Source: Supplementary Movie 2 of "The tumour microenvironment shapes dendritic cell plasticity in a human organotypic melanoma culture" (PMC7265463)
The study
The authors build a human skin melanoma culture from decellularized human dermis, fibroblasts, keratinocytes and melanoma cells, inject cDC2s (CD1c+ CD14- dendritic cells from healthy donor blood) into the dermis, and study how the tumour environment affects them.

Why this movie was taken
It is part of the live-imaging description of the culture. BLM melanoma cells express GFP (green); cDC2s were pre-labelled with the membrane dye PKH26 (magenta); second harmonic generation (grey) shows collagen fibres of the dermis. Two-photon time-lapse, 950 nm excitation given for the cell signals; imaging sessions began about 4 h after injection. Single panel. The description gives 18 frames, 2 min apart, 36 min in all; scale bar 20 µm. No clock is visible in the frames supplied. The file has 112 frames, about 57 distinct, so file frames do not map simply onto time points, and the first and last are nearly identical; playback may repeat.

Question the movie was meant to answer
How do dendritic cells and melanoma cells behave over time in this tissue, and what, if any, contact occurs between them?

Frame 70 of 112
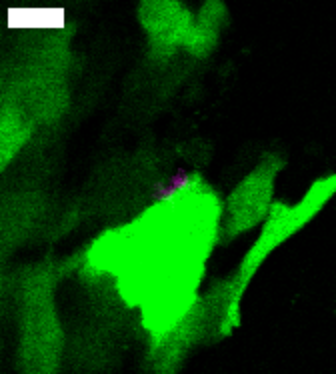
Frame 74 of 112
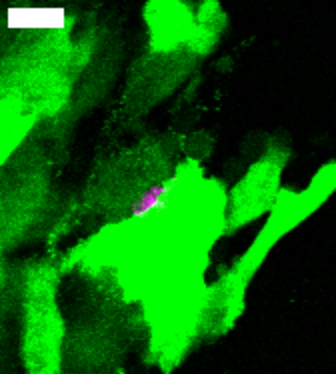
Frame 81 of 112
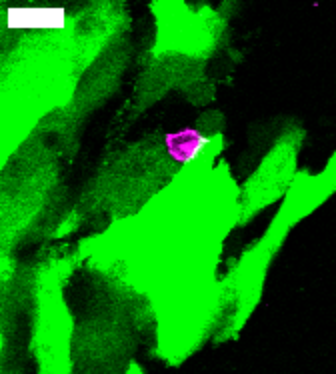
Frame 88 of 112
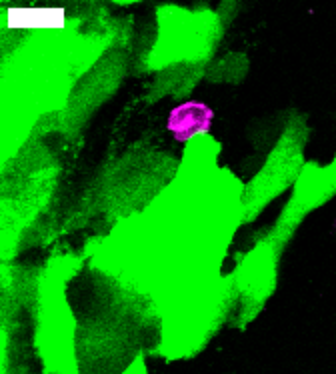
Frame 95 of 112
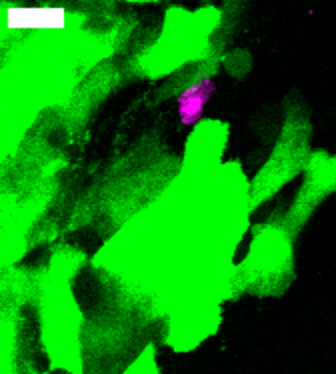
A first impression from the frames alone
A file of cDC2-sized round GFP bodies moves off ahead of the cDC2, and one parks. Seen: about three smooth, evenly dim bodies of roughly 11 µm lie in a loose row beyond the tip around frames 76-81. They shift away from the tip as the cDC2 arrives. By about frame 91 one is left beside the neighbouring melanoma process, where it stays nearly still. They keep round outlines and do not break up. Inference: they match the cDC2 in size, so shed melanoma blebs are not the only reading. They could be rounded amoeboid melanoma cells, large apoptotic bodies, or immune cells that lost PKH26 and carry weak GFP. Being pushed along a channel by the cDC2 would explain the order and direction of movement; a slow depth change could also hide some of them.

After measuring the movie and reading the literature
Dendritic cell takes a green body's place
In living engineered skin tumour tissue, one dendritic cell touching a cell-sized, dimly green round body filled that body's place within a two-minute step while the body appeared 12 micrometres further on; this was seen once, and whether the cell pushed it is untested.

What cannot be tested comes first: there is no depth stack and frames are two minutes apart, so cause and continuous identity stay open.

The round green bodies are real. Three are visible and two could be tracked. The best, A, is about 11 um wide, near the 12-15 um of the cDC2, and keeps its size and GFP over some 37 um before parking; it moves 3.2 um in the last 19 frames. An unseeded search finds the same bodies. The file is two loops of 56 frames, and time stamps in Fig. 3e, matched by eye, give two minutes per frame; the published panels begin after this event.

The collagen loop shows one specific encounter. Up to frame 83 body A lies under a thin collagen arch, with little collagen signal inside its outline and the cDC2 against its side. At frame 84 a body of the same size and brightness is 12.3 um further on, beside B, and the cDC2 covers 98% of A's old footprint. The cDC2 stays about three frames and withdraws. Collagen there shifts by at most 0.7 px per step against 33 px for A.

Several measurements go against a push. Contact preceded only 1 of 3 large steps, and only 1 of 10 steps that A began in contact was large. A moved 6.5 um while the cDC2 retreated, B moved 8.1 um with the cDC2 6-7 um away, and step sizes are uncorrelated. The step at 84 has the fourth lowest local collagen correlation of 39, and afterwards the footprint shows mostly collagen signal, not an empty space. Collagen may have closed in, or the focus may have shifted a little. In favour, A's direction lies within about 33 degrees of the cDC2's own step. Tip advance, flow or the bodies' own movement must explain the rest of the file.

The bodies are unlikely to be cDC2s without dye: the labelled cDC2 shows GFP of 5-6, A about 75. Melanoma origin is inferred. Rounded cells, apoptotic bodies and large vesicles remain possible; melanoma blebbisomes have this size but bleb actively.

The source paper describes contact and sampling of small particles, not this. Dendritic cells displacing beads in gel is published. What is left as new is a single candidate case in human dermis, 1 event in Movie 2 and 0 of 1 other movie, where a similar body with no cDC2 beside it shifts about 6 um. The original z-stacks would be the first check.

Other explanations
Not mutually exclusive.
1) Focus change makes or exaggerates the motion, 0.15. FOR: SHG correlation with frame 97 climbs from 0.41 (71) to 0.93 (89) while the bodies move; A's step has a weak link to SHG change (rho 0.36, p 0.09); step 84 is 4th lowest of 39 in local SHG correlation; the footprint fills with SHG. AGAINST: even that correlation is 0.94, and the collagen shifts at most 0.7 px per step there against 33 px for A. Focus change probably explains the gradual appearance of bodies at 65-76.
2) Identity swap at 83-84, 0.2. AGAINST: two main bodies before and after, same size and GFP, in an unseeded search. FOR: no z data, B's fit weakens at the same step, and a weaker small disc is also picked up at 84.
3) Bodies motile in their own right, A leaving before the cDC2 enters, 0.3. FOR: 2 of 3 large steps had no prior contact. AGAINST: smooth round outline at 2-min sampling, nearly still from 87 on.
4) Tip advance or local flow carries them, 0.35 as a contributor. FOR: slow up-right drift of bodies and bright puncta; tip row 143 to 122 over 78-92. AGAINST for the jump: tip row 137 to 139 at that step.
5) cDC2s that lost PKH26, 0.03: the one labelled cDC2 reads GFP 5-6 against about 75.
6) Caps of larger melanoma cells below the plane, 0.05 for A, which keeps its diameter over 37 um; still possible for the dim bodies on the right.
7) Apoptotic bodies or dying cells: open, no death marker.

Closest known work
Nearest: PMC12307229 (passages opened). Migrating dendritic cells push outward with a central actin pool and displace beads in agarose. Same: dendritic cells moving obstacles under confinement. Left as new here: one candidate case with a tumour-derived, cell-sized body in human dermis, force untested.
PMC11906356 (passages opened): blebbisomes, mean diameter 8.9-14.9 um by cell line, from B16-F1 melanoma among others, and blebbisome-like vesicles from MV3 melanoma in 3D collagen. Same size and parent type; they bleb actively, these look smooth at 2-min sampling; no dendritic cell displacement.
PMC7265463 (source, opened): contact and sampling of small particles, not displacement.
PMC6370915 (passages opened): rounded-amoeboid melanoma cells at invasive fronts; a possible identity.
PMC10753850 (search abstract only): melanoma blebs and shed vesicles.

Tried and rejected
Withdrawn from my first version: that the cDC2 leaves a mostly empty pocket. The footprint is only 12% dark at 87-88 and mostly shows collagen signal. Rejected: a pure depth scan (consecutive SHG r 0.94-0.98 while cells move) and stage drift (at most 2.4 px over three frames). Rejected on GFP level: unlabelled cDC2. Came out against pushing: A step against cDC2 step and contact before large steps, 1 of 3. Fits to A before frame 76 jitter by several um and were not used for single steps; C was not trackable. Four searches for displacement by immune cells or related contact found PMC12307229 as the nearest.

